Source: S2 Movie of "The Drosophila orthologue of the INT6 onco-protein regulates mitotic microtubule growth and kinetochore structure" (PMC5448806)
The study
The authors use RNA interference to deplete Int6, the Drosophila version of the mammalian INT6/eIF3e protein, from cultured Drosophila S2 cells, and examine mitosis in fixed and living cells.

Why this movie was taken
It is the Int6 RNAi example in the live-imaging part of the basic description; a separate movie (S1) shows a control cell. Cells were treated with Int6 double-stranded RNA for 5 days and plated on concanavalin A-coated dishes. They express histone H2B-GFP (green, chromosomes and nuclei) and mCherry-tubulin (red, microtubules and unassembled tubulin). Filming of the dividing cell was started in prometaphase. Single panel, with parts of neighbouring cells also in view. Each frame is a maximum projection of 8 spinning-disk confocal sections 1 µm apart. The printed clock, apparently hours:minutes:seconds, runs from 00:00:00 to 03:53:23 over 98 frames, on average about 2.4 min apart. No scale bar is given.

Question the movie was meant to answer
How do the chromosomes and the spindle behave over time in a dividing cell depleted of Int6, and how long does each stage of mitosis take?

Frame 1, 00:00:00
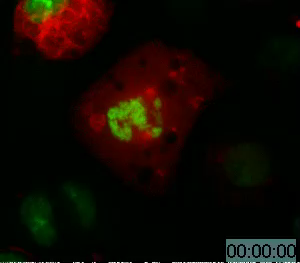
This S2 cell is in prometaphase: its chromosomes are condensed but not yet aligned. H2B-GFP shows a lumpy, horseshoe-shaped chromatin mass, with a few chromosomes lying apart on one side, rather than a plate.

Normally, microtubules from centrosomes and from around the chromosomes are focused into two poles, kinetochores attach to opposite poles, and chromosomes congress to the equator. The spindle checkpoint holds back APC/C until kinetochores are attached; cohesin is then cleaved, sister chromatids separate and the cell divides. In control S2 cells this typically takes some tens of minutes.

Here mCherry-tubulin is concentrated in foci above and below the chromatin and in a larger patch beside it, against a bright diffuse pool of probably unassembled tubulin. No bipolar spindle with clear fibres is visible. The foci are probably microtubule-organizing centres; S2 cells often carry extra centrosomes, so several foci need not result from Int6 loss. Smaller spots lie farther out in the cytoplasm. The brightly labelled neighbour, by contrast, has an interphase-like microtubule network.

Int6 is an eIF3 translation-factor subunit, also linked to protein degradation in other work. The movie asks whether a depleted cell can build a spindle, align its chromosomes and leave mitosis on time; one frame cannot tell delay from ordinary early prometaphase.

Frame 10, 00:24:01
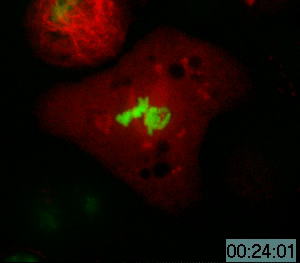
The cell is building a bipolar spindle whose upper half is not yet focused, and is drawing its chromosomes toward an equator without completing a plate. The outlying chromosomes rejoin the main mass within about 6 min. Then, mainly between 9 and 21 min, the horseshoe narrows into a ragged, kinked band across the axis joining two tubulin foci. These foci move apart, the upper one travelling most, so they are probably the poles, pushed apart by motors and microtubule growth.

By 18–24 min mCherry-tubulin shows distinct fibre bundles. Below the chromatin they converge on one focus, but above it they are split: one bundle reaches the upper focus, while another points away from the kinked side of the band and ends free, well short of that focus. It is probably a kinetochore fibre not yet gathered into the pole; Drosophila cells can grow microtubules from kinetochores (PMC9323100). A split pole could pull the band into its kink.

The large patch beside the chromosomes stays put without visible fibres, so my earlier reading of it as an organizing centre now looks doubtful.

With a loop and protruding arms still off the band and no sister separation at 24 min, the checkpoint is probably still active. That duration alone does not yet show delay.

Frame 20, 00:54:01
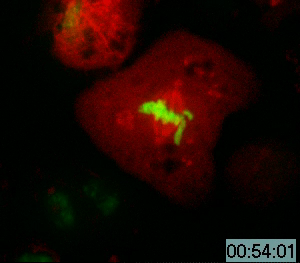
The spindle focuses its split upper half and gathers nearly all its chromosomes into a plate, with one long piece of chromatin still protruding. At 30–36 min mCherry-tubulin still shows the free-ended bundle beside the one that reaches the upper focus. Between 36 and 42 min the two come together, so both half-spindles taper to single poles, and the kinked band straightens as they do. Minus-end motors probably gather the stray fibre into the pole. The poles also draw roughly a fifth closer together, as expected if kinetochore fibres pull tighter as more attach.

The chromatin looks like a narrow, tidy plate at 45 min, but this is partly a focus effect: the H2B-GFP area drops and then recovers by about 40% within 3 min, together with a brightening of neighbouring nuclei. The plate is therefore best dated to about 45–48 min, and it was probably never as complete as it looked.

A hook hanging from one end of the plate at 42–45 min is a long rod pointing toward the lower pole by 54 min, with a short piece on the opposite side. This is probably a chromosome that has lost stable bi-orientation, though a long arm swinging free or early local sister separation could look similar.

The rest of the plate stays intact, so this is not anaphase. The control cell in S1, also filmed from prometaphase, separates its sisters between 53 and 55 min, so 54 min is not yet a clear delay.

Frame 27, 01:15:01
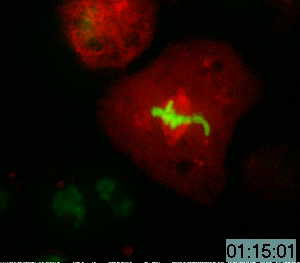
The cell stays in a metaphase-like state, with its bipolar spindle intact but its plate still untidy. mCherry-tubulin shows two compact half-spindles converging on poles that end slightly closer together, so fibres are holding the chromosomes under opposing pull even though alignment is incomplete.

The rod at the plate's end stops pointing toward the lower pole. Between 60 and 63 min the rod and short piece give way to one curved arm, which then trails outward beyond the spindle, still joined to the plate; the short piece may partly have left the imaged sections, because total H2B-GFP signal drops by about a sixth in that step. My reading of a chromosome that had lost bi-orientation now looks less likely: this is probably a long chromosome arm swinging free, though a poorly attached chromosome remains possible. Its near disappearance at 72 min is probably a focus shift, because the lower half-spindle fades too.

By 69 min the thick lump at the plate's other end has thinned, and a second projection extends beside the upper half-spindle. Sisters have not separated at 75 min, about 20 min later than in the S1 control cell, so delay is now likely; unsatisfied kinetochores are the probable cause, but checkpoint activity is not visible here.

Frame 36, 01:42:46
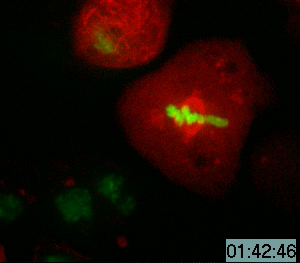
The cell remains arrested before anaphase, although its chromosomes are now better aligned than at 75 min. The projection beside the upper half-spindle folds back into the plate by about 84 min, and the trailing arm straightens between 81 and 84 min, then stays roughly in line with the plate as a rod reaching beyond the spindle. That strengthens the free-arm reading: its kinetochore is probably held within the spindle, while the long arm lies outside where few fibres act on it. The plate stays knobbly, with no sustained movement of chromatin toward either pole.

mCherry-tubulin shows a shorter, rounder spindle with poles somewhat closer together, so kinetochore pulling probably outweighs outward pushing, though tilting could contribute.

At 103 min, the continued absence of sister separation strengthens the case for delay. A few weakly attached kinetochores may sustain the checkpoint; impaired APC/C activation or protein degradation after Int6 loss is another possibility. Neither is visible here.

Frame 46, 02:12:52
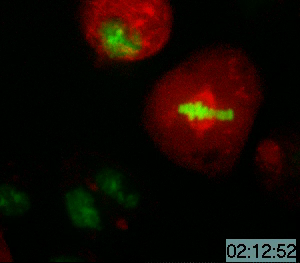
The cell stays arrested at metaphase at 2 h 13 min: its sister chromatids have not separated, and it has held a plate-like alignment for almost 90 min. The spindle has reached a steady state, with almost no further change in pole separation, so outward pushing and kinetochore pulling are probably now balanced.

Tension on the plate looks more even, as the kinked, knobbly end straightens into a compact band from about 2 h 04 min. The rod bends one way and then another without leaving the plate, which fits a free arm held at its kinetochore. The rod also ends shorter, perhaps through extra condensation during long arrest, although tilt could do the same.

The cell outline shrinks and rounds, most rapidly after 2 h 07 min, but the neighbouring interphase cell shrinks with it, so this is mostly the focus rising from the spread bases rather than the cell letting go of the concanavalin A. It says nothing against the cell's health. A better plate without anaphase keeps both a few faulty attachments and failed APC/C activation in play.

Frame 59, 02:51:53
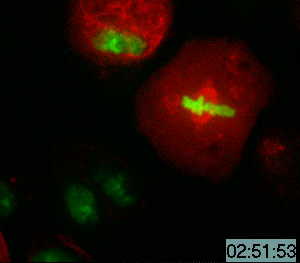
The cell is still arrested at metaphase at 2 h 52 min, with cohesion holding along the plate and both half-spindles still pulling on it. The plate tilts slightly by 2 h 34 min but never splits, and mCherry-tubulin shows the poles almost as far apart as before, perhaps marginally closer, so the spindle is being maintained rather than collapsing.

The rod beyond the spindle remains flexible. Its end opens into a small ring at 2 h 40 min and closes again by 2 h 46 min; at 2 h 49 min the rod folds up toward the upper half-spindle, making a V with the plate, and by 2 h 52 min it lies straight again. The ring is probably a long arm curling, or two sister arms bowing apart while joined elsewhere. Because each change reverses within minutes and nothing stays poleward, it is not anaphase; a long arm outside the fibres is swinging freely.

The cell looks smallest and roundest at 2 h 25 min and wider again 3 min later, but its interphase neighbour changes size in step, so this follows the focus rather than rounding and respreading. A stable spindle still fits either a persistent checkpoint signal or impaired APC/C activation.

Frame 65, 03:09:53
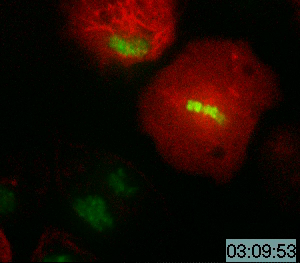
The cell is still arrested before anaphase at 3 h 10 min: its chromosomes stay condensed in a single row across the spindle axis, with no sister sets moving poleward.

From 2 h 52 min the plate gradually looks slimmer and loses its side projections, and from 3 h 01 min the half-spindles lose definition, until by 3 h 10 min mCherry-tubulin shows only a diffuse glow around a shorter plate. This is not good evidence of better-aligned arms or of spindle disassembly. The visible chromatin shrinks smoothly by about a third over these 18 min, neighbouring nuclei dim, and the spread outline of the neighbouring interphase cell widens at the same time, so the sections are probably sinking toward the cell bases and leaving part of the plate and spindle out. Real microtubule loss cannot be excluded, but chromosomes that remain lined up suggest some spindle support persists.

The narrow gap in the row at 3 h 10 min separates chromosomes side by side along the plate, rather than sisters toward opposite poles, so it is not anaphase. The cause of the arrest, checkpoint signalling or impaired APC/C activation, remains unresolved.

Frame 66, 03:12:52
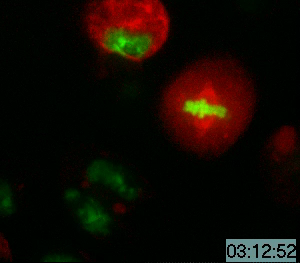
The cell still has an intact bipolar spindle and remains arrested before anaphase at 3 h 13 min. mCherry-tubulin again shows two compact half-spindles tapering from the chromosomes to opposite poles. Rebuilding a spindle within 3 min is unlikely, so this strongly supports focus drift over microtubule loss at 3 h 10 min.

The chromosomes form one continuous plate, with short projections toward both poles and the rod still attached at one end. The gap in the row was therefore probably incomplete sampling of the plate, and no sister sets have moved apart.

The dividing cell and its interphase neighbour both look smaller and rounder at once, so the sections have probably moved from their spread bases to higher in the cells. The intact spindle makes gross spindle collapse an unlikely cause of the arrest, but checkpoint signalling and impaired APC/C activation both remain possible.

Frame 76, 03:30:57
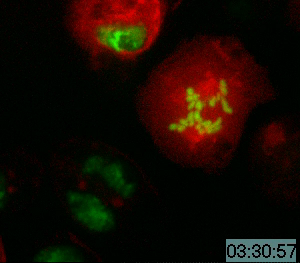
Sister chromatids are finally separating, after at least 3 h 22 min of prometaphase and metaphase, but unevenly. The plate is still single at 3 h 22 min; by 3 h 25 min both ends have forked, and the former rod has opened into two strands, which supports reading it as paired sister arms. The strands then splay toward opposite half-spindles, making an X by 3 h 28 min. By 3 h 31 min an upper group has broken free on one side, while a beaded chromatin column still joins the two sides on the other.

The poles move to roughly one and a half times their former separation by 3 h 31 min, and this starts as the plate ends fork, as expected when cohesion gives way and outward pushing prevails. This could be anaphase, triggered after long delay by APC/C and separase, with incompletely resolved sisters or bad attachments forming the bridge. Alternatively, it could be cohesion fatigue, known from other arrested cells, in which prolonged pulling parts sisters without mitotic exit, typically some pairs before others (PMC3149067). Chromatin is still condensed and no cleavage furrow is clear, so both remain possible.

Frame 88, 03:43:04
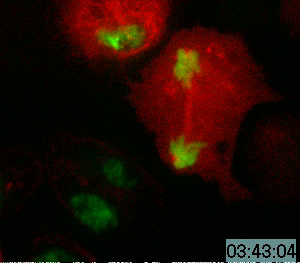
The cell is completing a true anaphase and leaving mitosis. By 3 h 32–3 h 33 min the chromatin column joining the sisters has parted, so it was a transient link. Two sister sets then move to opposite ends, fastest until about 3 h 37 min and more slowly afterward, ending more than twice as far apart. Spindle elongation is under way from the start of this movement and probably supplies more than half of the separation, because the polar tubulin moves outward along with the chromatin; kinetochore fibres probably shorten too, since the sets also close in on the poles, mostly by 3 h 37 min, with arms trailing behind.

From about 3 h 37 min mCherry-tubulin gathers into a single thin midzone bundle, which strengthens by 3 h 43 min. Bundling of midzone microtubules usually follows the fall in Cdk1 activity, so this favours APC/C-driven exit over my cohesion-fatigue alternative. The last long arm in the upper set draws in and the chromosomes merge into smoother masses, probably telophase beginning.

The cell edge grows spiky protrusions but shows no clear furrow 18 min after sisters began to part, whereas the S1 control cell has a broad midzone of many bundles and a deep waist about 5 min after separation. The delayed anaphase in this Int6-depleted cell was not blocked; what held it back remains unknown.

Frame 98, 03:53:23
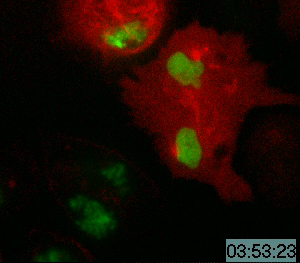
The cell is finishing telophase and rebuilding two nuclei, but its cytoplasm remains undivided. From 3 h 45 min the H2B-GFP masses broaden and smooth, the upper one first, and their arms are mostly absorbed by 3 h 53 min, leaving one short tail. Chromatin is decondensing and nuclear envelopes are probably re-forming, though no envelope marker is present. This confirms mitotic exit and makes isolated cohesion fatigue unlikely.

mCherry-tubulin shows the midzone bundle thinning and bending, though it is still visible at the end, while a focus beside each nucleus, probably the centrosome, becomes clearer. The nuclei end slightly closer together, as expected if the spindle no longer pushes them apart.

The cell spreads further, this time while its neighbour keeps its size, and sends out long protrusions, with no furrow or compact midbody, so it is binucleate for now. The S1 control cell had two rounded daughters within about 10 min of sister separation, so nearly 30 min without a furrow makes failed cytokinesis probable. This cell is much flatter than that control, and strong spreading could itself prevent furrowing, so Int6 loss need not be directly responsible. Overall, this cell waited at least 3 h 22 min before anaphase, about four times as long from the start of filming as the control, then reached late telophase within about 30 min: the main delay lies before sister separation, its cause still unproven.

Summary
A dividing cell uses microtubules to align its chromosomes between two poles. The spindle checkpoint restrains APC/C until kinetochores are attached; separase then cuts cohesin, freeing the sisters. This Int6-depleted S2 cell managed each step up to nuclear re-formation, but with a long wait before anaphase. At 0 min H2B-GFP showed scattered, condensed chromosomes. mCherry-tubulin showed two foci with distinct fibres by 18–24 min, but one half-spindle was split until about 42 min, and a metaphase-like plate formed by 45–48 min. Protruding chromatin, probably mostly a long arm, kept the plate untidy until 84–103 min. A bipolar spindle held the chromosomes until 3 h 22 min; its apparent loss at 3 h 10 min and the apparent rounding of the cell were focus drift. Sisters began separating by 3 h 25 min, a chromatin link parted by 3 h 33 min, and a single thin midzone bundle appeared from about 3 h 37 min. By 3 h 53 min the cell had two smooth nuclei in undivided cytoplasm.

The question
Largely answered for this cell. Prometaphase lasted about 45–48 min from the start of filming, a minimum because its onset was missed. The metaphase-like state lasted a little over 2 h 30 min (plate at 48 min, 1 h 15 min, 2 h 52 min and 3 h 13 min). Anaphase began between 3 h 22 and 3 h 25 min; telophase followed from about 3 h 43 min and was nearly complete at 3 h 53 min. The control cell in S1, also filmed from prometaphase, formed a plate by roughly 35–39 min and separated its sisters at 53–55 min, so the Int6-depleted cell took about four times as long, with most of the excess in the metaphase-like state. The spindle focused late but stayed bipolar, and the chromosomes aligned untidily yet separated into two sets. One cell against one control cannot prove that Int6 loss caused the delay, nor reveal the mechanism.

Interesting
1. The cell stayed arrested long after its plate looked orderly, then entered anaphase. Either a few kinetochores kept the checkpoint active, or APC/C activation or protein degradation was impaired; Int6 is known to promote Cullin neddylation in flies (PMC2375110). The delay is clear, its cause is not. Imaging Mad2 or BubR1 at kinetochores with cyclin B-GFP, and co-depleting Mad2, would separate these.

2. Sister separation was uneven: both plate ends forked first, while a chromatin column persisted for several minutes. Long arms may have been slow to untangle, cohesion may have weakened during the arrest, or attachments may have been faulty. A second dividing cell in the control movie also shows chromatin stretched between its separating sets, so such links need not come from Int6 loss. Labelled centromeres and arm loci, cohesin imaging and many cells with matched arrest times would help.

3. The cell became binucleate without a visible furrow and with a single thin midzone bundle, whereas the control built a broad midzone and two daughters within about 10 min of separation. Cytokinesis probably failed, through flattening on concanavalin A, long arrest or Int6 loss. Longer filming on less adhesive surfaces, with controls and labelled Rho1 or myosin, plus rescue with RNAi-resistant Int6, would test this.

